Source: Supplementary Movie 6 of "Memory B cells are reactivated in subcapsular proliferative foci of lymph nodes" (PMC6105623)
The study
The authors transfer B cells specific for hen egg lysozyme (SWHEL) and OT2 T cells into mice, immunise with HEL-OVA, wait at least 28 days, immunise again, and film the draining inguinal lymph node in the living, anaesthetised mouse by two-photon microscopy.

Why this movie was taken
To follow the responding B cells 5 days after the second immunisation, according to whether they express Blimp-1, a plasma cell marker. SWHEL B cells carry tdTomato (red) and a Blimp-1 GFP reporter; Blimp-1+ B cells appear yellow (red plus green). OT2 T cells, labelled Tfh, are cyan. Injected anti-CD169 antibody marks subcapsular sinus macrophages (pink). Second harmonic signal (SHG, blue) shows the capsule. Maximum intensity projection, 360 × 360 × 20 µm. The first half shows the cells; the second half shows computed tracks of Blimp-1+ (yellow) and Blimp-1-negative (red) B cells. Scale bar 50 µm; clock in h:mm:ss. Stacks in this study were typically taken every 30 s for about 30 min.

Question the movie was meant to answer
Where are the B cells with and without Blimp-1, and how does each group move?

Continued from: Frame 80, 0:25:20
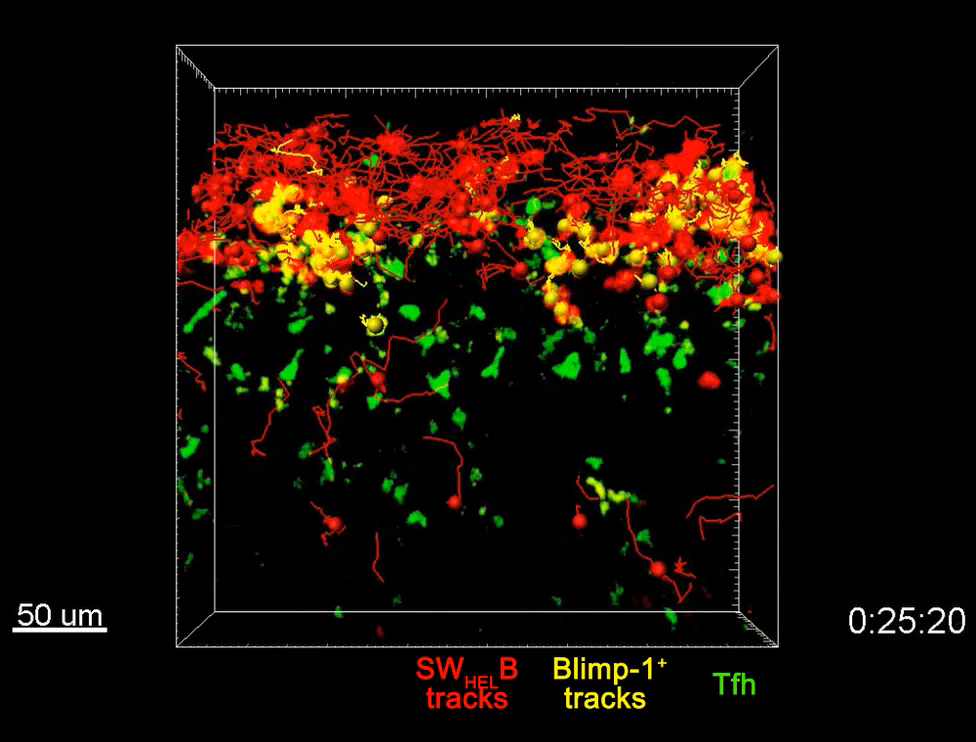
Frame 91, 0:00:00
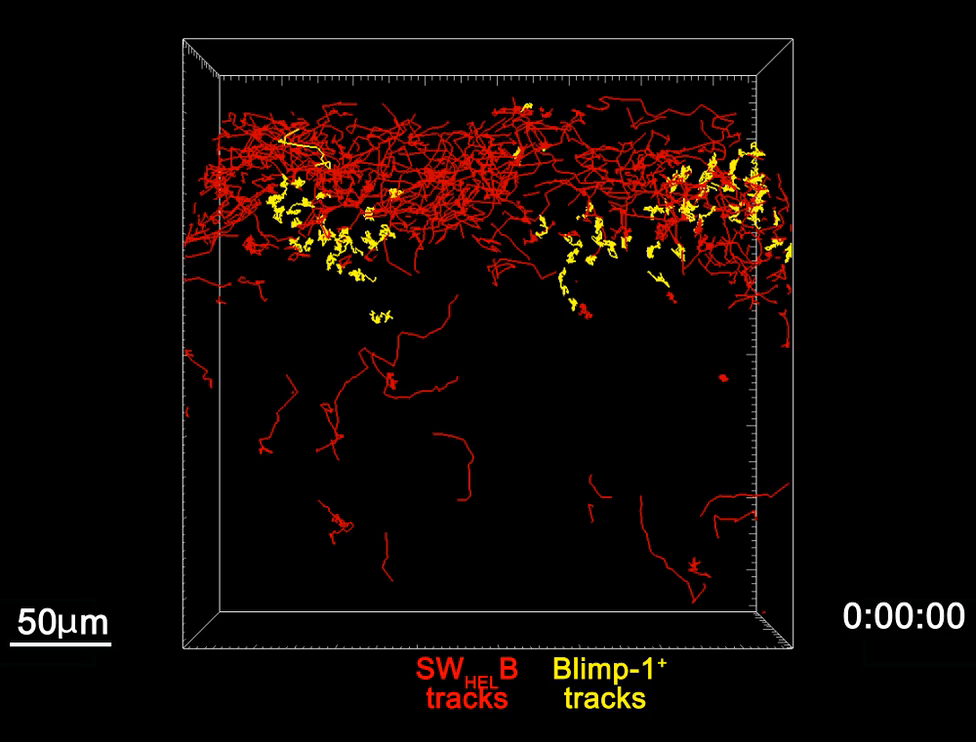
The Blimp-1-negative B cells keep travelling to the end, in several directions, while Blimp-1+ cells remain in their foci. Two Blimp-1-negative cells that were close together beneath a focus part ways: one climbs toward the capsule at about 10 µm/min, the other moves sideways about 25 µm. A third crawls about 40 µm deeper in seven minutes, so the capsule-ward runs are probably only part of a broader search. A fourth climbs about 45 µm to the fixed, branched body, where its path ends; within two minutes a cell emerges on the other side under a new path, so it probably passed along or behind the body and its track was broken there.

The recording then restarts with paths alone. With the cell bodies gone, most Blimp-1+ paths are compact knots, concentrated in the two foci and often toward the deeper side of the subcapsular band. Blimp-1-negative paths criss-cross the whole band, running through and between the foci. Because both share this tissue, reduced motility probably accompanies differentiation, perhaps through stronger adhesion. Broken tracks make some Blimp-1-negative paths look shorter than the real journeys, whereas swapped identities among crowded cells could lengthen others in the mesh.

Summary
Five days into recall, HEL-specific B cells concentrate beneath the capsule, among CD169+ macrophages that, from other work, capture lymph-borne antigen (PMC6413714). At 0:00:00, Blimp-1+, Blimp-1-negative and intermediate cells already share two main foci, so differentiation began before filming. OT2 T cells lie mainly beneath the foci.

Blimp-1+ cells then hold station: cells that can be followed typically shift about 5 µm over 12-minute intervals, part of it tissue drift, and the foci persist to about 35 minutes. Blimp-1-negative cells travel along the subcapsular band and through the foci. Deeper ones alternate pauses with runs reaching about 10 µm/min, both toward and away from the capsule; one covers more than 70 µm in ten minutes. Some enter or leave the thin slab. OT2 T cells rearrange throughout, overlapping individual deep B cells for roughly one to eight minutes.

Local reactivation followed by reduced motility would explain this pattern, but the movie shows neither antigen recognition, delivery of T cell help nor an unambiguous switch to Blimp-1 expression.

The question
The movie answers this clearly for this region, but only partly as a general rule. Both populations occupy the subcapsular area. Blimp-1+ cells cluster in foci, often on the deeper side of the band, whereas Blimp-1-negative cells spread along the band, with a few deeper. The frames at 0:00:00 and 0:21:58 without macrophage signal show position and persistence; the 0:13:07 track frame and final tracks-only frame show compact Blimp-1+ paths against long, criss-crossing Blimp-1-negative ones. Exceptions occur in both groups. Projection, crowding, broken tracks (one breaks as its cell passes a branched body) and T cell overlap affect individual assignments, and one thin region of one node cannot establish generality.

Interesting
Blimp-1+ cells are grouped, whereas Blimp-1-negative paths also fill the gaps between foci. Foci may be local differentiation niches or clonal expansions. I am confident of the grouping, but not its cause. Multicolour lineage labelling would test clonality; staining for stromal cells, CXCL12 and survival factors would test a niche.

One deep Blimp-1-negative cell stays put from start to end, before, during and after about eight minutes of T cell overlap, and its path is a compact knot. It may be held by antigen or an unlabelled partner, or be unhealthy. The arrest is clear, the explanation speculative. Fluorescent HEL, a calcium reporter and a viability marker would help separate these.

One Blimp-1+ path over the capsule covers about 25 µm, most of it in three minutes, as fast as Blimp-1-negative cells. Its cell has weaker reporter signal than its Blimp-1+ neighbours, so early Blimp-1+ cells may retain motility; a tracking error or false Blimp-1 assignment remains possible. Confidence is low. Three-dimensional tracking with GFP intensity per cell would test whether speed falls as Blimp-1 rises, and photoconversion would reveal later destinations.

